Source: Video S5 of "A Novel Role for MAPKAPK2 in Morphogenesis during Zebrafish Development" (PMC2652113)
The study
The authors examine betty boop (bbp), a maternal-effect mutant from a genetic screen, in which embryos from homozygous mutant mothers are studied whatever the father's genotype. They ask what the gene does in epiboly, the early process in which the cells at the animal pole spread and thin over the yolk cell.

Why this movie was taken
It is the mutant half of a pair with a wild-type calcium movie. One live bbp embryo, injected at the 1-cell stage with the ratiometric calcium indicator Fura-2, is filmed from early epiboly to about 50% epiboly. Colour is the pseudo-coloured Fura-2 ratio: cool colours are low calcium, warm colours high. It is a single panel. Image pairs were collected every 15 s according to the methods; whether each movie frame is one pair is not stated. No clock or scale bar is printed, and the view is not stated. The identification rests on file order and caption, since the frames carry no genotype label.

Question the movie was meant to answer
What are the level, timing and location of calcium activity in a bbp embryo during early epiboly, and do they differ from wild type?

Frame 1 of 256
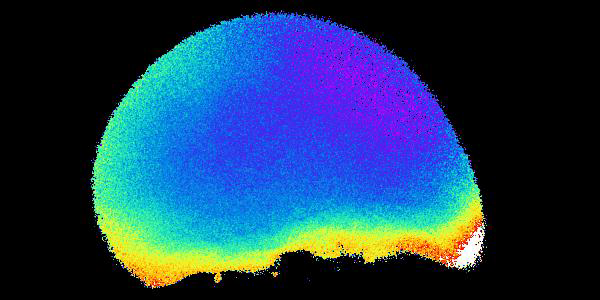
The zebrafish embryo at this stage is a cap of cells on one large yolk cell. A thin epithelium, the enveloping layer, covers loosely packed deep cells. Beneath them lies the yolk syncytial layer (YSL), a multinucleate zone of yolk-cell cytoplasm that extends just past the blastoderm margin. In normal epiboly, deep cells intercalate and thin the cap, while yolk microtubules and later a contractile actomyosin band at the margin help draw it over the yolk. Calcium can trigger such contraction through myosin light-chain kinase, so Fura-2 here tests whether losing maternal bbp product alters signalling where that force is made.

The blastoderm is still a tall dome, consistent with early epiboly, with the animal pole apparently uppermost. Calcium reads low across most of the cap and climbs steeply into a band along the margin, where blastoderm meets YSL. One marginal sector reaches the top of the scale, well above the rest, so the margin is not uniformly active. The yolk below gives no displayed signal. One frame cannot separate a brief transient from a sustained elevation, and ratios at the thin, curved edge are less reliable, so whether this hot sector flickers or persists is the first thing to watch.

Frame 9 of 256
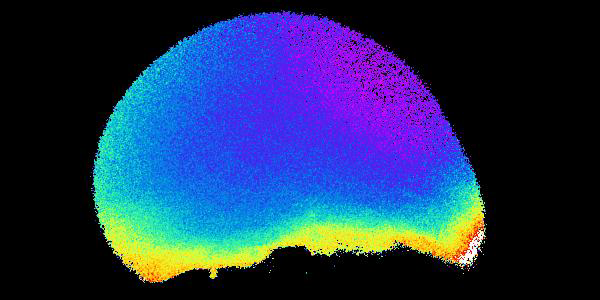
The hottest marginal sector is already losing calcium, while the rest of the marginal band holds. The band where blastoderm meets the yolk syncytial layer (YSL) stays high throughout, but the off-scale core of this sector shrinks by more than half. If each frame is one 15 s pair, that takes about two minutes. A single brief transient is unlikely: in blastula-stage superficial cells, spikes of about half a minute have been recorded [PMC3467228]. More likely a long local elevation is running down on top of a standing marginal gradient, perhaps maintained by the YSL. Thin-edge or yolk-related bias in the ratio could also produce the fixed part of the pattern.

Over the cap, the ratio drifts down: the lowest-calcium flank widens, with some points falling below the displayed range, and the opposite flank drops too. Such a smooth, shared decline suggests slow relaxation of resting calcium or drift in dye and background, rather than signalling by individual cells. No wave or clear cell-sized flash appears, and the dome has not measurably thinned or advanced over the yolk.

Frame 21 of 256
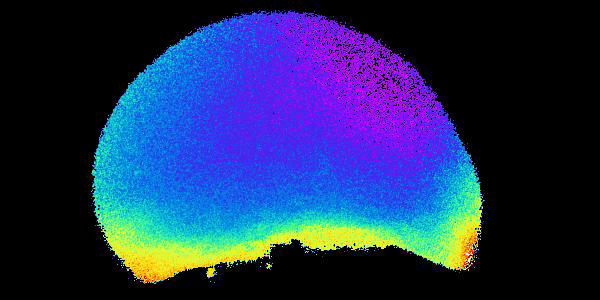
The hottest marginal sector keeps losing its calcium elevation gradually. Its off-scale core contracts step by step to a few points against the outer edge, and the adjoining stretch of margin falls from high to intermediate ratio. The opposite end of the margin and the central band stay high, so uniform dye or background drift cannot fully explain the loss.

If frames are 15 s apart, the decline spans a further three minutes, slower than a typical cell-level spike. Probably calcium that rose before filming is being pumped back into the endoplasmic reticulum or out of the cell, though a changing edge thickness or yolk contribution could lower the ratio too. No wave carries the elevation along the margin.

The cap stays low, with a slight further drift down, but its cells are not entirely silent: at frames 20 and 21 a faint patch begins to rise between the low-calcium flank and the margin. It may be a single enveloping-layer cell or small group starting to release stored calcium. The dome shows no clear epibolic advance.

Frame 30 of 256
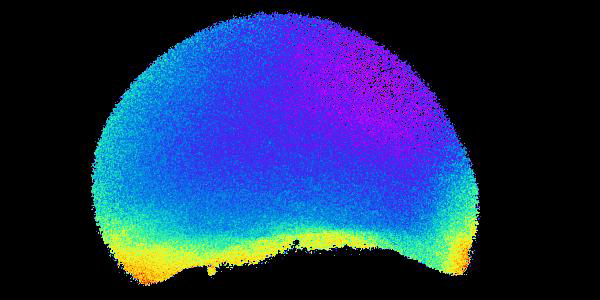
A cell or small group in the cap completes a brief calcium transient, the first clear one of the movie. The patch that began faintly at frames 20 and 21 is strongest at 22, fades through 24 and is gone by 26. If frames are 15 s apart, it lasted just over a minute, as expected for a burst of store release, probably through IP3 receptors in an enveloping-layer cell, followed by pumping out of the cytosol. No neighbour follows.

The marginal calcium hotspot keeps relaxing toward the level of the rest of the margin. Its last off-scale core is gone, leaving a small high-ratio zone that now roughly matches the opposite end of the margin, which has barely changed. The sector is therefore losing its excess while the band itself persists, as expected if clearance outpaces calcium entry or release there. The decay has run for about seven minutes since filming began. The same flank shifts slightly inward, so altered edge geometry could account for part of the drop.

The lowest-calcium flank fluctuates from frame to frame rather than declining, which weakens my earlier suggestion of continuing relaxation or dye drift across the cap. No wave appears, and the blastoderm shows no measurable epibolic advance.

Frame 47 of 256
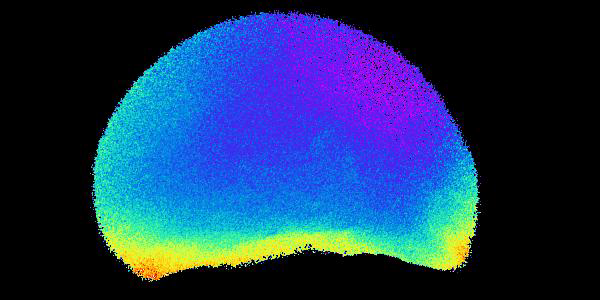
Neighbouring sites in the cap now release calcium one after another. A weak patch rises beside the low-calcium flank at frames 39 to 41. A second appears nearer the centre at 41 to 43. As it fades, two more come up next to it on the side toward the margin; both are distinct by 44 and still present at 47. They may be single enveloping-layer cells or small groups releasing stored calcium, probably through IP3 receptors, but no cell outlines confirm this. Each site lasts a minute or so if frames are 15 s apart. The order from one patch to its neighbours is a first hint of local spread, perhaps through gap junctions, but independent firing would look the same.

The margin stays high. Beneath the low-calcium flank, the hot core flickers and dims only slightly, so its decay has nearly levelled off, while intermediate ratios reach further into the adjoining cap. Calcium may be spreading or being released there, though a change in tissue thickness could look similar. The opposite end remains at least as high. No wave crosses the blastoderm, and epiboly has not clearly advanced.

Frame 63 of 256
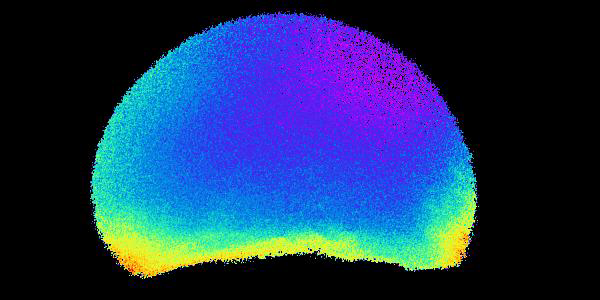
A cell or small cluster in the cap gives the strongest local calcium transient so far, and its neighbour fires just before it. A faint, elongated patch rises between the low-calcium flank and the margin at frames 53 to 55. From 56 a compact, much stronger patch appears directly beside it on the marginal side, peaks at 57 and is nearly gone by 60. If frames are 15 s apart, it lasted about 75 s, with a sudden rise and slower fade: probably IP3-triggered store release in an enveloping-layer cell, then pumping out of the cytosol. It spans about 6% of the blastoderm's width, consistent with one or a few cells. Calcium or IP3 may have passed from the first site to the second, but independent firing is possible, and nothing spreads further. The two patches present at frame 47 have faded by 50.

Beneath the low-calcium flank, the margin has stopped decaying: its hot core fluctuates and ends no weaker than at frame 47. Continued entry or release probably balances clearance there, although fixed edge bias remains possible.

The arched central margin has sunk slightly toward the yolk while the lobe opposite the hotspot draws up. The embryo is therefore probably tilting; this is not clear epibolic advance.

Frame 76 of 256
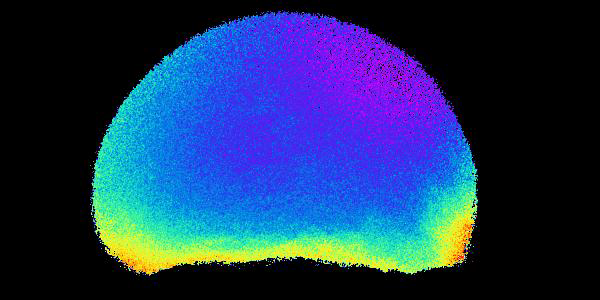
Separate small groups of cells are now raising calcium at nearly the same time. Two faint patches in the central cap and a stronger bulge just above the margin, toward the low-calcium flank, are absent at frame 69 and present by 72. The cap patches peak at 73 and have almost gone by 76, about 75 to 90 s if frames are 15 s apart, again fitting brief store release, probably in enveloping-layer cells. The marginal bulge outlasts them, remaining weak and diffuse at 76, so that site is either clearing calcium more slowly or still releasing it. The tissue between them stays low, so no wave joins them. A shared trigger is possible, but so is coincidence.

The marginal hot core beneath the low-calcium flank regains strength, with more near-maximal points, while the opposite end dims slightly. Renewed release or entry could explain this, but the embryo's attitude is also changing: the central margin keeps sinking toward the yolk as the opposite lobe draws up. Tilt therefore remains a real alternative, and true epibolic advance is not shown.

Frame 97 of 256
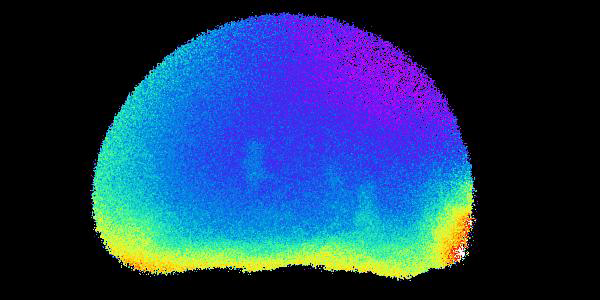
Cells in the cap are now releasing calcium more often, at scattered sites. A patch toward the animal pole glows from frame 76 to about 81, beginning as the neighbouring site that peaked at 73 fades. Two touching patches with fairly sharp, angular outlines appear above the central margin around 78 to 81. They are gone by 83, when a stronger one fires higher in the cap and lasts until about 87. A cluster just above the margin at 91 to 94 gives way, by 97, to an elongated patch higher up and two nearer the low-calcium flank. The compact, angular shapes favour single enveloping-layer cells or small groups. Touching sites may be briefly coupled, but most successive sites are too far apart to show spread.

The weak marginal bulge seen at frame 76 persists through 93 and is taller at 97. It may be firing repeatedly or staying elevated, unlike the brief cap patches.

The marginal hot core goes off scale again from frame 87, while the opposite end does not rise. Renewed local entry or release, probably in YSL or marginal cells, could explain this. However, the central margin has sunk by nearly a tenth of the dome's height since frame 30 without the outer lobes advancing, so the embryo is probably tilting, and edge geometry still matters.

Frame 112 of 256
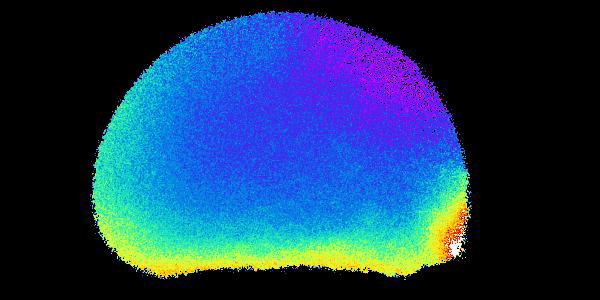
Activity in the cap again appears to pass between neighbouring cells. The elongated patch at frame 97 fades as an adjoining one appears at 99 on its animal-pole side, toward the low-calcium flank, and by 102 mainly this second patch remains. A separate weak patch shows beside the low-calcium flank at 99 to 101. At 104 to 106 a faint arch covers ground just beyond both earlier sites, while a slanting patch rises at 105 nearer the low-calcium flank; both dim by 107 to 109, and the cap is nearly quiet by 112. Because the second patch touches the first and follows it within about 45 s, if frames are 15 s apart, local spread through gap junctions between enveloping-layer cells is plausible. Independent, repeated firing would look the same. Nothing crosses the cap.

The marginal hotspot does not follow these short events. Its off-scale core enlarges through 112 while the opposite end dims, so entry or release there may outpace clearance. The hotspot flank also shifts slightly inward; that could be local contraction, or a tilt that biases the ratio at both ends. The margin shows no clear advance, and the bulge just above it has weakened.

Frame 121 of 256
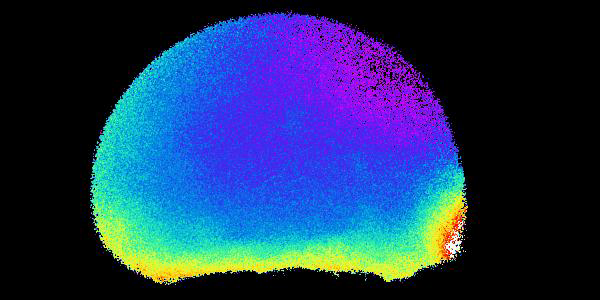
Calcium passes between adjoining sites once more, near the low-calcium flank. A patch that rises at frame 113 fades while one beside it, nearer the margin, appears at 114, peaks at 115 and dims by 117. At 114 the two are joined. This ordered step, completed within about half a minute if frames are 15 s apart, supports local spread between enveloping-layer cells, though independent firing remains possible and nothing travels further. Other events stay separate: a faint rise near the animal pole around 118, and two patches at 121, one central and one below the low-calcium flank.

The low-calcium region expands at 115, recedes by 118 and is widest at 121. Because the whole cap shifts with it, measurement noise or background is likelier than coordinated signalling.

The marginal hotspot stays off scale and grows a little despite the lower ratios elsewhere, so its excess does not simply follow this drift. The marginal lobes sit very slightly nearer the yolk, while the hotspot flank moves inward. This could be marginal constriction, but a tilt or the signal cutoff at the yolk edge could mimic it, and the change is too small to count as epibolic advance.

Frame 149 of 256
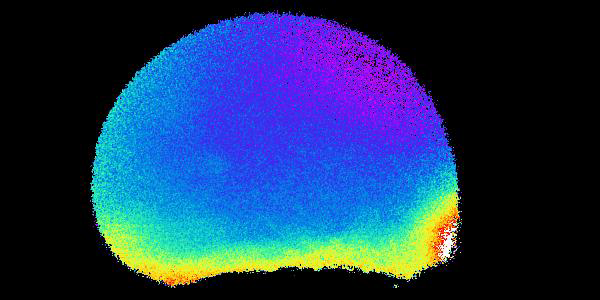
Single cells or small groups in the cap keep releasing calcium briefly, now also on the side away from the low-calcium flank. A weak, angular patch lights above the central margin around frames 126 to 127 and is gone by 130. An elongated patch rises on the opposite side at 135 and fades over several frames. As it does so, another appears nearer the animal pole at 138 to 141, and a third, higher still and central, at 139 to 142. By 144 the cap is quiet. A compact spot then flashes on the opposite side, strongest at 147 and fading at 149. These are probably enveloping-layer cells firing from internal stores. The 135 to 140 series steps toward the animal pole, but the sites do not touch, so independent firing is as likely as spread.

The marginal hotspot stays off scale. Its core enlarges until about frame 140 and then levels off, while the opposite end regains calcium by 149, so the two no longer change in opposition.

The apex shifts away from the hotspot while the hotspot flank moves further inward. This suggests the embryo is rolling slightly, which could itself alter the hotspot's ratio; clear advance over the yolk is still not seen.

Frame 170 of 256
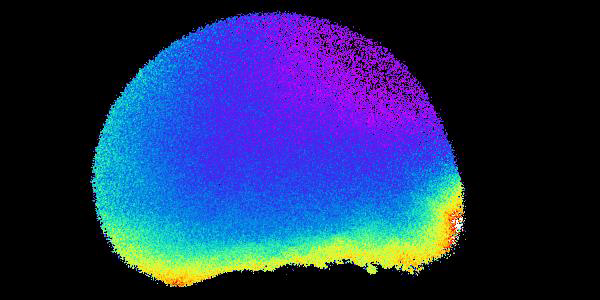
Several groups of cap cells raise calcium almost together, the most synchronous episode so far. After a faint, broad rise on the side away from the low-calcium flank at frames 150 to 153, the cap is quiet until 158 to 159. At 160 to 161, within about 30 s if frames are 15 s apart, at least four sites come up: two compact patches stacked along the animal-to-margin axis, and others forming a broken arch toward the low-calcium flank. The arch fades by 164, the stacked pair by 168, and almost nothing remains at 170. Near-synchrony suggests a shared trigger or gap-junction coupling between enveloping-layer cells, but no ordered spread is visible, and the pair outlasts the rest.

The marginal hotspot's off-scale core shrinks from about frame 160, and fastest between 166 and 170, while its flank moves outward. Clearance may now outpace release or entry, but rolling could mimic this. The cap's broad fall at 170 may be measurement drift, yet the rest of the margin holds.

The margin does not advance; its yolk-facing edge becomes irregular, with small rounded bulges. These could be blebbing or uneven tension in marginal or yolk cytoplasm, or dim signal crossing the display cutoff.

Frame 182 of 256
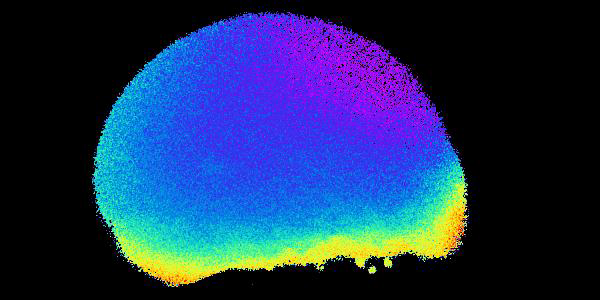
The marginal hotspot is losing its excess calcium again. Its off-scale core dwindles through frame 174 and is gone by 176, and by 182 only a smaller near-maximal zone remains. If frames are 15 s apart, this took about three minutes, slow enough for pumps to be gradually outpacing entry or release. The rest of the marginal band stays high, so the loss is local, although changing edge geometry could contribute.

Beneath this sector, the yolk-facing edge recedes toward the animal pole. Rounded bodies with the margin's ratio remain near their original positions, and some now look separate. This favours cytoplasm left behind as the edge withdraws over growing blebs, though loss of dim signal at the display cutoff could also create such islands.

The flank just above the hotspot becomes slightly indented, perhaps from local contraction or continued rolling. Cap cells give only two faint, separate rises: one toward the animal pole at frames 171 to 174, and one on the side away from the low-calcium flank from 180 to 182. Nothing spreads, and the margin shows no clear advance.

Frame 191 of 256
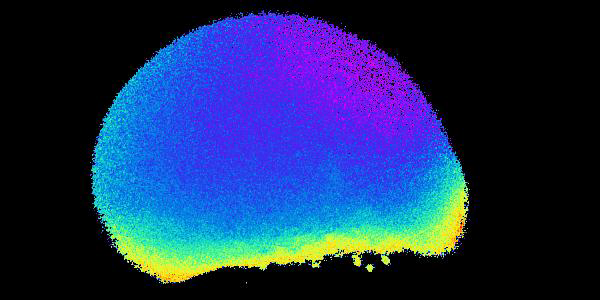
The marginal hotspot keeps losing its excess calcium: its near-maximal zone shrinks to a sliver at the outer edge by frame 191. The opposite end of the margin dims slightly as well, so the loss is no longer confined to one sector, as I described at 182. Pumps may be outpacing calcium entry or release at both ends, but continued rolling could also change both edges. The band between them stays high.

Cells near the central margin give a small, brief rise, clearest at frame 188 and faded by 191, when another faint patch appears higher in the cap below the low-calcium flank. Both fit local store release, and nothing spreads. The low-calcium region widens at 185 to 187, then recedes across the whole flank, which looks like measurement drift.

The rounded bodies stay beside the yolk-facing edge and look more separate from it, without growing. This mildly favours left-behind cytoplasm over active blebbing. The indented flank straightens, arguing against sustained local contraction, and the margin shows no clear epibolic advance.

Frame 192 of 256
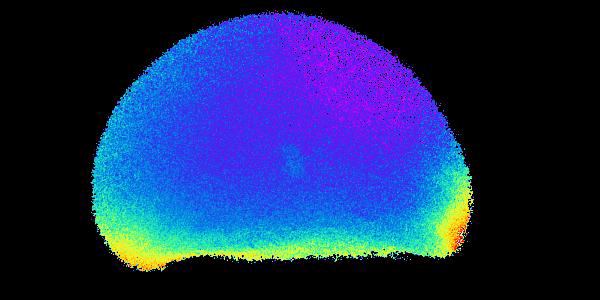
The embryo's whole outline changes in a single step, more likely from a recording break, repositioning or refocusing than from tissue movement. The central margin straightens, the lobe opposite the hotspot draws toward the animal pole, and the rounded bodies vanish together. Earlier shape changes took many frames, so neither epiboly nor contraction need be inferred, and elapsed time across this step is uncertain.

The marginal hotspot regains a small near-maximal zone but no true off-scale core, while the central band becomes thinner and lower. Calcium may have risen there during a gap, but the simultaneous change in view makes edge bias equally plausible; the decline I described through 191 may therefore not have reversed biologically. The rounded bodies' abrupt loss also weakens my reading of them as left-behind cytoplasm.

Cells in the central cap show a compact raised-calcium patch, clearer than the faint spot at 191, which lay nearer the low-calcium flank. It is probably another enveloping-layer store release at a different site, though the change in view leaves some doubt about continuity.

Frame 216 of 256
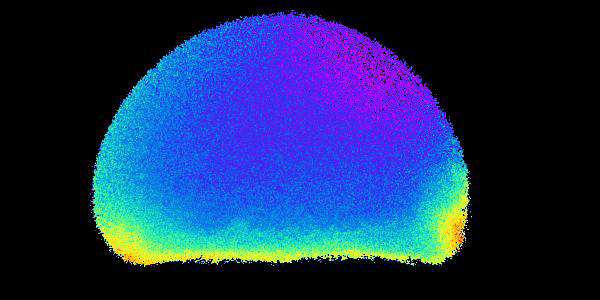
The margin stays uneven: the hotspot holds its small excess while the stretch between the two ends gains a little calcium. The hotspot's near-maximal zone flickers in size but its overall level at 216 is about what it was soon after the step at 192. Entry or release there roughly balances clearance. The central band, thin after that step, is slightly higher and more continuous from about frame 200, and the part next to the hotspot gains most. Broader YSL or marginal-cell release could raise it. However, the lobe opposite the hotspot draws up while the hotspot end sits slightly lower, so the embryo is probably rolling, which would also redistribute edge bias. This is not clear epibolic advance.

Cells in the cap are nearly quiet. The central patch stays clear through 194 and is gone by 197, little more than a minute after it came into view if frames are 15 s apart, as expected for brief store release. Two fainter rises follow, one below the low-calcium flank at 210 to 211 and one on the opposite side at 213 to 215; neither spreads. The low-calcium region widens at 196, then recedes as the lower cap rises smoothly, which suggests a slow resting rise or measurement drift.

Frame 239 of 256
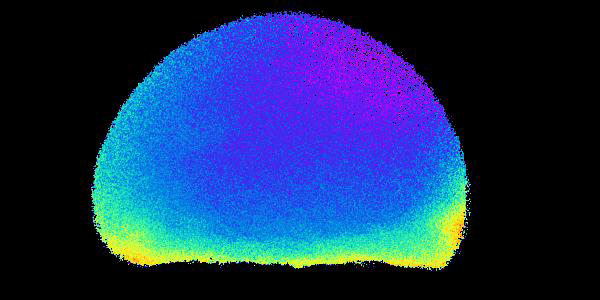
Cells or cytoplasm at the margin now raise calcium in a distinct burst, the first clear episode along the yolk-facing edge rather than in the old hotspot. The stretch between the central margin and the hotspot is ordinary until frame 229, rises sharply at 231, holds a plateau near the top of the scale from 232 to 237, and has fallen only about halfway back by 239. If frames are 15 s apart, the burst has already lasted more than two minutes. The hotspot does not surge with it, and the outline stays nearly the same, so local store release fits better than edge bias alone. The YSL is a likely source, but marginal enveloping-layer cells cannot be excluded.

A weaker rise follows one frame later in the adjoining part of the central margin, and intermediate ratios reach further into the nearby cap at 235 and remain there at 239. Calcium may be spreading locally; the burst does not travel around the margin, unlike the long-range marginal waves described for zebrafish epiboly [PMC4632309].

Cells on the cap's side away from the low-calcium flank show a broad, faint rise from about 236 to 239. Epibolic advance remains unclear.

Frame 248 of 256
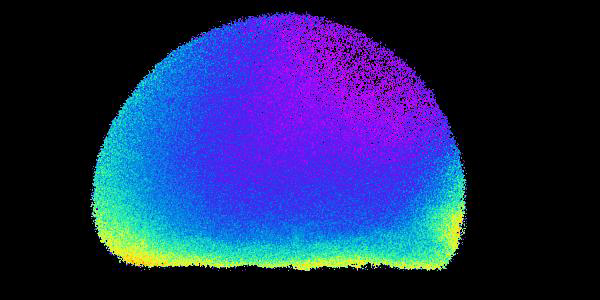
Cells in the cap resume brief, isolated calcium release. The broad, faint rise on the side away from the low-calcium flank shifts slightly toward the margin by frames 240 to 242, then fades. At 243 a compact patch appears abruptly closer to the centre, weakens at 244, and only a trace remains by 245. Another small rise may stand just above the central margin at 248. The compact patch is probably a single enveloping-layer cell or small group releasing stored calcium; the broader rise could be several cells, or cells lying deeper. The first two sites could be linked, but they do not touch and no continuous spread is visible.

The marginal stretch that burst at 235 keeps settling, reaching its earlier level by about 246 to 248, and its intermediate ratios retreat from the cap, as expected if pumps clear what was released. The hotspot also weakens and no longer exceeds the opposite end. The whole embryo reads lower in single frames at 242 and 248 and recovers between, so this is probably measurement noise.

The central margin becomes straighter and sits slightly nearer the yolk, while the apex and outer lobes barely move. Slight local epibolic advance is possible, but dim edge signal crossing the display cutoff could look the same.

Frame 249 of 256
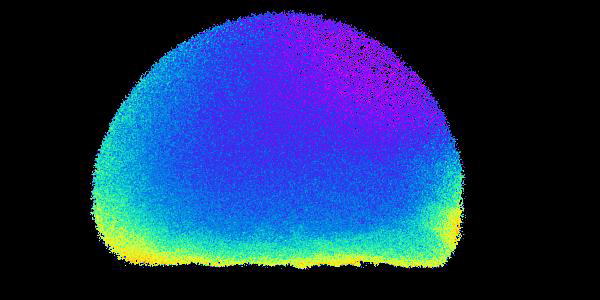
The embryo's calcium reading recovers everywhere at once from the single low frame before it, which is a measurement shift rather than signalling. At frame 248 the whole blastoderm read low; at 249 the low-calcium flank, central cap, opposite flank and both ends of the margin step back to about their frame 247 level. Calcium released from one site should start locally and spread, but here no source or front can be seen, and nothing exceeds its earlier value by much. The same one-frame fall and recovery occurred at 242.

The flank just above the hotspot is the one place that may rise more than its surroundings, as a faint, broad patch. One frame cannot show whether this is local release. The hotspot itself looks slightly broader, but no more than the general shift would explain. The small rise above the central margin is now barely distinguishable.

The margin and apex both shift slightly away from the yolk, so the local epibolic advance I suggested at frame 248 gains no support.

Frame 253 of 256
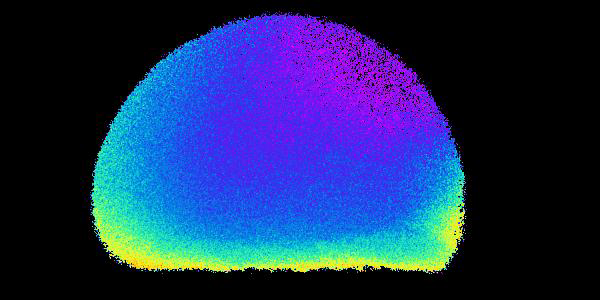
Cells on the flank just above the hotspot keep a weak, broad calcium rise. The patch that emerged at frame 249 is clear at 250 to 252 and still faintly present at 253, so it has lasted about a minute or more if frames are 15 s apart. It reaches inward from the embryo's edge but does not travel across the cap. Slow local release in marginal or enveloping-layer cells could produce it; a small tilt of this curved flank could too. Elsewhere the cap is almost quiet, with only a faint new spot at 253 below the low-calcium flank.

The low-calcium flank widens at 250, narrows at 251 and is wide once more at 253, with many points below the displayed range and the central cap falling alongside it. These reversals within single sampling intervals, without a source or front, fit measurement drift rather than a calcium wave.

The marginal band stays high. The hotspot weakens at 253 while the opposite end holds, but one frame of dimming during a general fall does not establish faster clearance.

The yolk-facing margin sits slightly lower, but the apex also drops, so most of this is probably whole-embryo movement; epibolic advance is still not demonstrated.

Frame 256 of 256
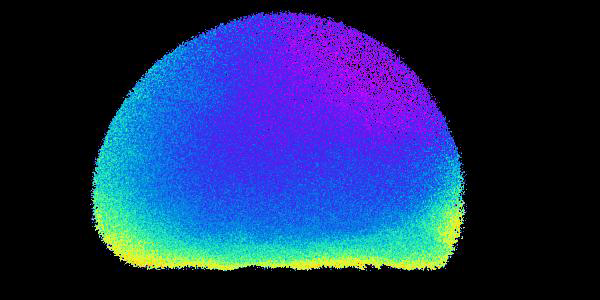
A single cell or small group in the cap fires another brief calcium transient. A compact patch below the low-calcium flank is just detectable at frame 253, clearest at 254, slightly weaker at 255 and almost gone by 256. If frames are 15 s apart, it lasted about 45 to 60 s. That fits a burst of store release, probably through IP3 receptors in an enveloping-layer cell, followed by pumping out of the cytosol. No neighbour follows, so nothing propagates.

The low-calcium flank recedes through 255 and returns at 256, supporting measurement drift rather than tissue-wide signalling. The marginal band stays high, with no new burst.

Across the movie, this embryo combines a persistently high margin and slow local fluctuations with repeated, scattered cap transients, some in adjoining pairs. The paired wild-type movie stays near the low end of its display and shows no comparable cap transients or marginal hotspot, so these features may be abnormal, though that is one embryo of each kind. The visible margin still shows no clear advance, although the caption places the end near 50% epiboly; the undisplayed yolk prevents a direct measure of coverage.

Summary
A zebrafish blastoderm spreads over its yolk cell as cells rearrange and the yolk syncytial layer (YSL), microtubules and later an actomyosin band help move the margin. Calcium can activate myosin there. Assuming 15 s per frame, the movie lasts about 64 minutes.

This embryo kept calcium low in the cap and high along the margin throughout. One marginal sector began off scale, relaxed by frame 30 (7 min), and was off scale again from frame 87 (22 min) until about 174 (43 min). It stayed moderately high across an abrupt change in view at frame 192 and ended weak. A separate marginal stretch burst from frame 231 (58 min), held until 237 and settled by about 246 to 248.

Cap cells, probably enveloping-layer cells, fired small transients of about a minute, first clearly at frames 20 to 24, mostly at 39 to 163 and sparsely to the end. Some adjoining sites fired in sequence (41 to 47, 53 to 58, 97 to 102, 113 to 115), but no wave crossed the embryo. The central margin sank by about a tenth of the dome's height between frames 30 and 113 while the outer lobes did not advance, so tilt is likelier than epiboly. Edge bias and drift also limit these readings.

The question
Level and location: in this bbp embryo the relative ratio was persistently highest at the margin (frames 1, 63, 149, 216, 256), off scale in one sector. Timing: that sector fluctuated over many minutes (1 to 30, 87 to 174), another stretch burst for about four minutes (231 to 246), and cap transients were brief and scattered (22, 57, 72 to 107, 113 to 115, 160 to 166, 254).

Difference from wild type: the paired wild-type movie (Video S4) stays near the low end of its display from start to finish. It shows no warm marginal sector, no marginal burst and no cell-sized cap transients, although its background noise is lower, so comparable events should have been easier to see. It shows only abrupt whole-embryo steps, which look like measurement changes. The pair therefore supports higher, more dynamic and more localised calcium activity in bbp. This rests on one embryo each, in different orientations, with no printed calibration to show that the colour scales match. Absolute concentration cannot be given, nor can YSL be separated from marginal blastoderm cells. The movie does not show whether calcium causes the later constriction. Loss of Nrz does release YSL calcium and prematurely contract the marginal actomyosin ring [PMC4632309], so such a link is plausible.

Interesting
1. The marginal hotspot fell and returned over tens of minutes. This could be slow local cycling of calcium entry and clearance. Confidence is low, because from frames 21 to 191 its off-scale size followed the inward shift of the same flank (correlation about -0.8 with the flank's outward position), so rolling could produce it; bbp embryos are known to shimmy (Video S1). The initial decline does not fit that relation. Imaging mounted embryos by light sheet, with a YSL-restricted calcium sensor and a calcium-insensitive reference, would test this.

2. Another marginal stretch burst at frames 231 to 237 with little outline change and no hotspot surge. The margin may contain independently firing domains. Confidence that the ratio rose is high; confidence in a YSL source is low. Faster imaging with a myosin reporter, plus local uncaging of calcium or a chelator, could locate the source and show whether contraction follows.

3. Cap transients sometimes passed between adjoining sites (frames 53 to 58, 97 to 102, 113 to 115) or rose together (160 to 161). Gap junctions or a shared trigger could coordinate them. Confidence in coupling is low to moderate, since chance has not been excluded. Membrane-labelled, second-scale imaging with gap-junction or IP3-receptor block, compared with randomised event times, would test it.

